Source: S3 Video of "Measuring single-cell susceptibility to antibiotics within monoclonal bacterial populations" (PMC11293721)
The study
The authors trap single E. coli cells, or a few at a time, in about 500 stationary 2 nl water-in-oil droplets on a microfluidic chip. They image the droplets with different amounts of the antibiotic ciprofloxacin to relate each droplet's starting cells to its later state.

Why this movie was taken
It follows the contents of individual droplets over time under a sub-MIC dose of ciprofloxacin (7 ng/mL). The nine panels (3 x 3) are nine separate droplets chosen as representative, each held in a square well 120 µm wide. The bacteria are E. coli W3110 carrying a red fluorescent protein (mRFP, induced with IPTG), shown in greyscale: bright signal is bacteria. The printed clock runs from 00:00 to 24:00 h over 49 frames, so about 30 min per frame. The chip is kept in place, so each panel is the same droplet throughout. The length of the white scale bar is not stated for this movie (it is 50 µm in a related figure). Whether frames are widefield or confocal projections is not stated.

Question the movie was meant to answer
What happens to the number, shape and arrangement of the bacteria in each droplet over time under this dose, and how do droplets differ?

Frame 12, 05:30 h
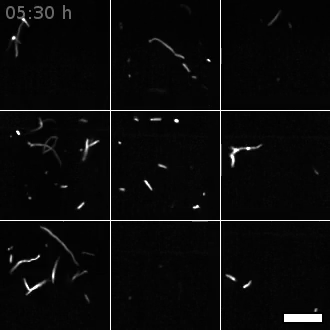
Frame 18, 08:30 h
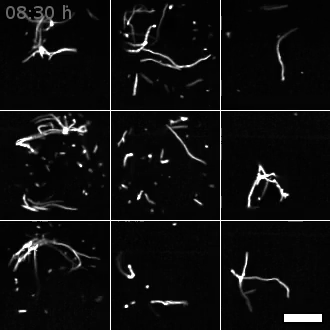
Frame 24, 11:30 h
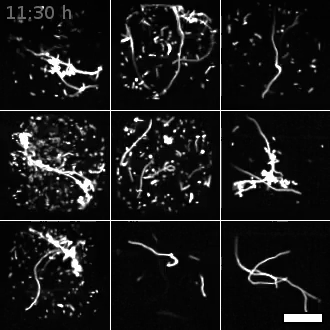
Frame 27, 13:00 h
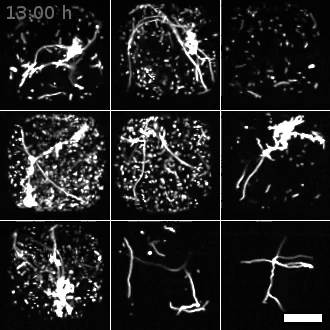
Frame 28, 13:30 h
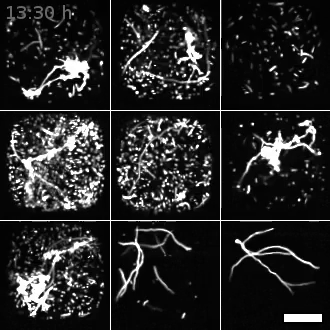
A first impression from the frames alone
The order of escape from the division block roughly follows early cell number, so cells may be titrating or outlasting the drug. Seen: sealed droplets filament and then fill with short cells at different times. Middle-left and bottom-left show the most visible cells at 2-5 h, and their short cells multiply by about 9-11 h. Bottom-middle, with very few early cells, stays filamentous until about 15 h and fills by 20 h. Bottom-right never does. Inference: several independent droplets recover within a few hours of each other, which argues against rare resistance mutations. The stagger fits less drug per cell in fuller droplets, loss of drug by light or partitioning into oil, or a threshold of repaired cells. Top-right is a partial counterexample, with few early cells but many short ones by 11:30. The notes treat the differences as founder variation and do not order recovery by early biomass.

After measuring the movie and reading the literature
Fuller droplets recover sooner: mostly a head start
Under a low dose of ciprofloxacin, droplets with more early bacteria tend to fill with short cells sooner, but droplets without the drug show the same ordering and the early advantage does not grow under the drug, so a simple head start plus luck explains it better than cells soaking up the drug together.

Each droplet is a small sealed culture founded by one to several E. coli cells. At 7 ng/mL ciprofloxacin most lineages elongate, and many then shed short cells that fill the droplet. The first reader proposed that droplets with more early cells escape first, perhaps by titrating or outlasting the drug.

What was missing comes first: recovery time could not be regressed on counted founders across the chip, because single founders are mostly invisible in the whole-chip movie. In the nine panels, where they can be counted, the correlation with founders is not significant (rho -0.49, p=0.18), and two of nine droplets break the order.

The looser ordering by early biomass is real. In panels it is -0.71 with early object count. On the chip, early signal predicts time to a biomass threshold (rho -0.64, n=275) and, less well, planktonic takeover (rho -0.41, n=221); recovery rises from 60% to 77% over quartiles. Part of this is built in, since early and late biomass are one quantity.

The proposed meaning is not supported. The drug-free chip shows the same ordering (rho -0.86, n=329). Under drug, the advantage of a fuller droplet is carried forward but not enlarged: the slope of later on earlier log signal stays between 0.82 and 0.97 from 7 to 16.5 h in 278 droplets. Collective escape should push it above one. Titration is also implausible by amount: 2.5e7 drug molecules per droplet against cells filling about a ten-thousandth of it (inference). Loss of drug to light or oil is untested. Rare mutation is unlikely, with 170-247 of 363 wells recovering.

Some measurements resist a pure head start. The delay per doubling agrees with doubling time only at middle thresholds; at the lowest it is three times longer, against 1.35 times without drug. In the drug-free chip the early advantage fades, whereas under drug it lasts. A small cooperative effect therefore stays possible. Independence of founders is inferred from the paper's endpoint fits, not shown here; a toy model is only compatible.

The clearest difference between the chips is scatter: residual timing spread is 2.6 h with drug, 0.9 h without, one chip each.

The source paper reports the outcome side, colony probability against founder number with independent cells, and tells referees that interactions should be negligible. It does not order recovery times under drug. The nearest outside paper, PMC10117806, asks the same question without drug, using counted founders, and reaches the opposite answer in another species. What remains new is small: ordinary, low interest.

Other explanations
Titration by cells (about 1%): 2 nl at 7 ng/mL holds about 2.5e7 molecules; a few to a hundred cells fill roughly 0.01% of the droplet (inference from known cell sizes). Also no amplification of early advantage.
Drug loss by light, decay or oil (about 5% as cause of the ordering): not tested; needs pre-aged drug droplets. A chip-wide clock alone would not order droplets by biomass. Short-cell doubling times in eight panels, 1.02-1.97 h, show no clear trend with recovery time.
Cooperative lag or leader-cell effect (about 12%): favoured by the excess delay at the lowest threshold and by persistence of the early advantage under drug but not without; against it, no slope above 1 in a check. An effect before 3.5 h would be invisible.
Rare resistance mutation (about 1%): 170-247 of 363 occupied wells recover, depending on criterion; sub-MIC dose. Re-exposure of recovered cells was not done.
Chip position or imaging artefact (below 2%): partial correlation unchanged.

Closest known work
PMC11293721 (source, opened in full): founder number raises colony probability, cells fit independence. Endpoint only; left as new here is the timing across one drug chip and its comparison with the drug-free chip.
PMC10117806 (nearest outside paper; opened, passages read): P. fluorescens droplets without antibiotic; lag, after correction for founder number, shortens with inoculum, attributed to a leader cell. Same question of head start against interaction; different species, counted founders, no drug, opposite conclusion.
PMC7039976 (opened, passages): beta-lactamase E. coli and cefotaxime in droplets; drug per cell sets the outcome. A true inoculum effect with an enzyme that destroys the drug.
PMC12849860 (opened, passages): stochastic fates of about 8-cell droplets, other antibiotics.
PMC7431077, PMC5847335, PMC10410211: search abstracts only.

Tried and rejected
Filled-area takeover: same sign, weaker (rho -0.34, n=153). Biomass at takeover against time of takeover (CV 0.37 against 0.17): not a fair test, both come from one signal. Back-extrapolated start of short-cell growth: 2.4-10.1 h in eight panels, too scattered. Fold change against early signal: rho -0.16 with drug, -0.58 without; against amplification but affected by saturation and regression to the mean. Panel 3 match in S2 (well 423) is wrong: already full at 10 h. My first draft said the drug-free chip shifts with threshold in the same way as the drug chip; this was too strong at the lowest threshold (ratio 1.35 against 3.1) and is withdrawn.

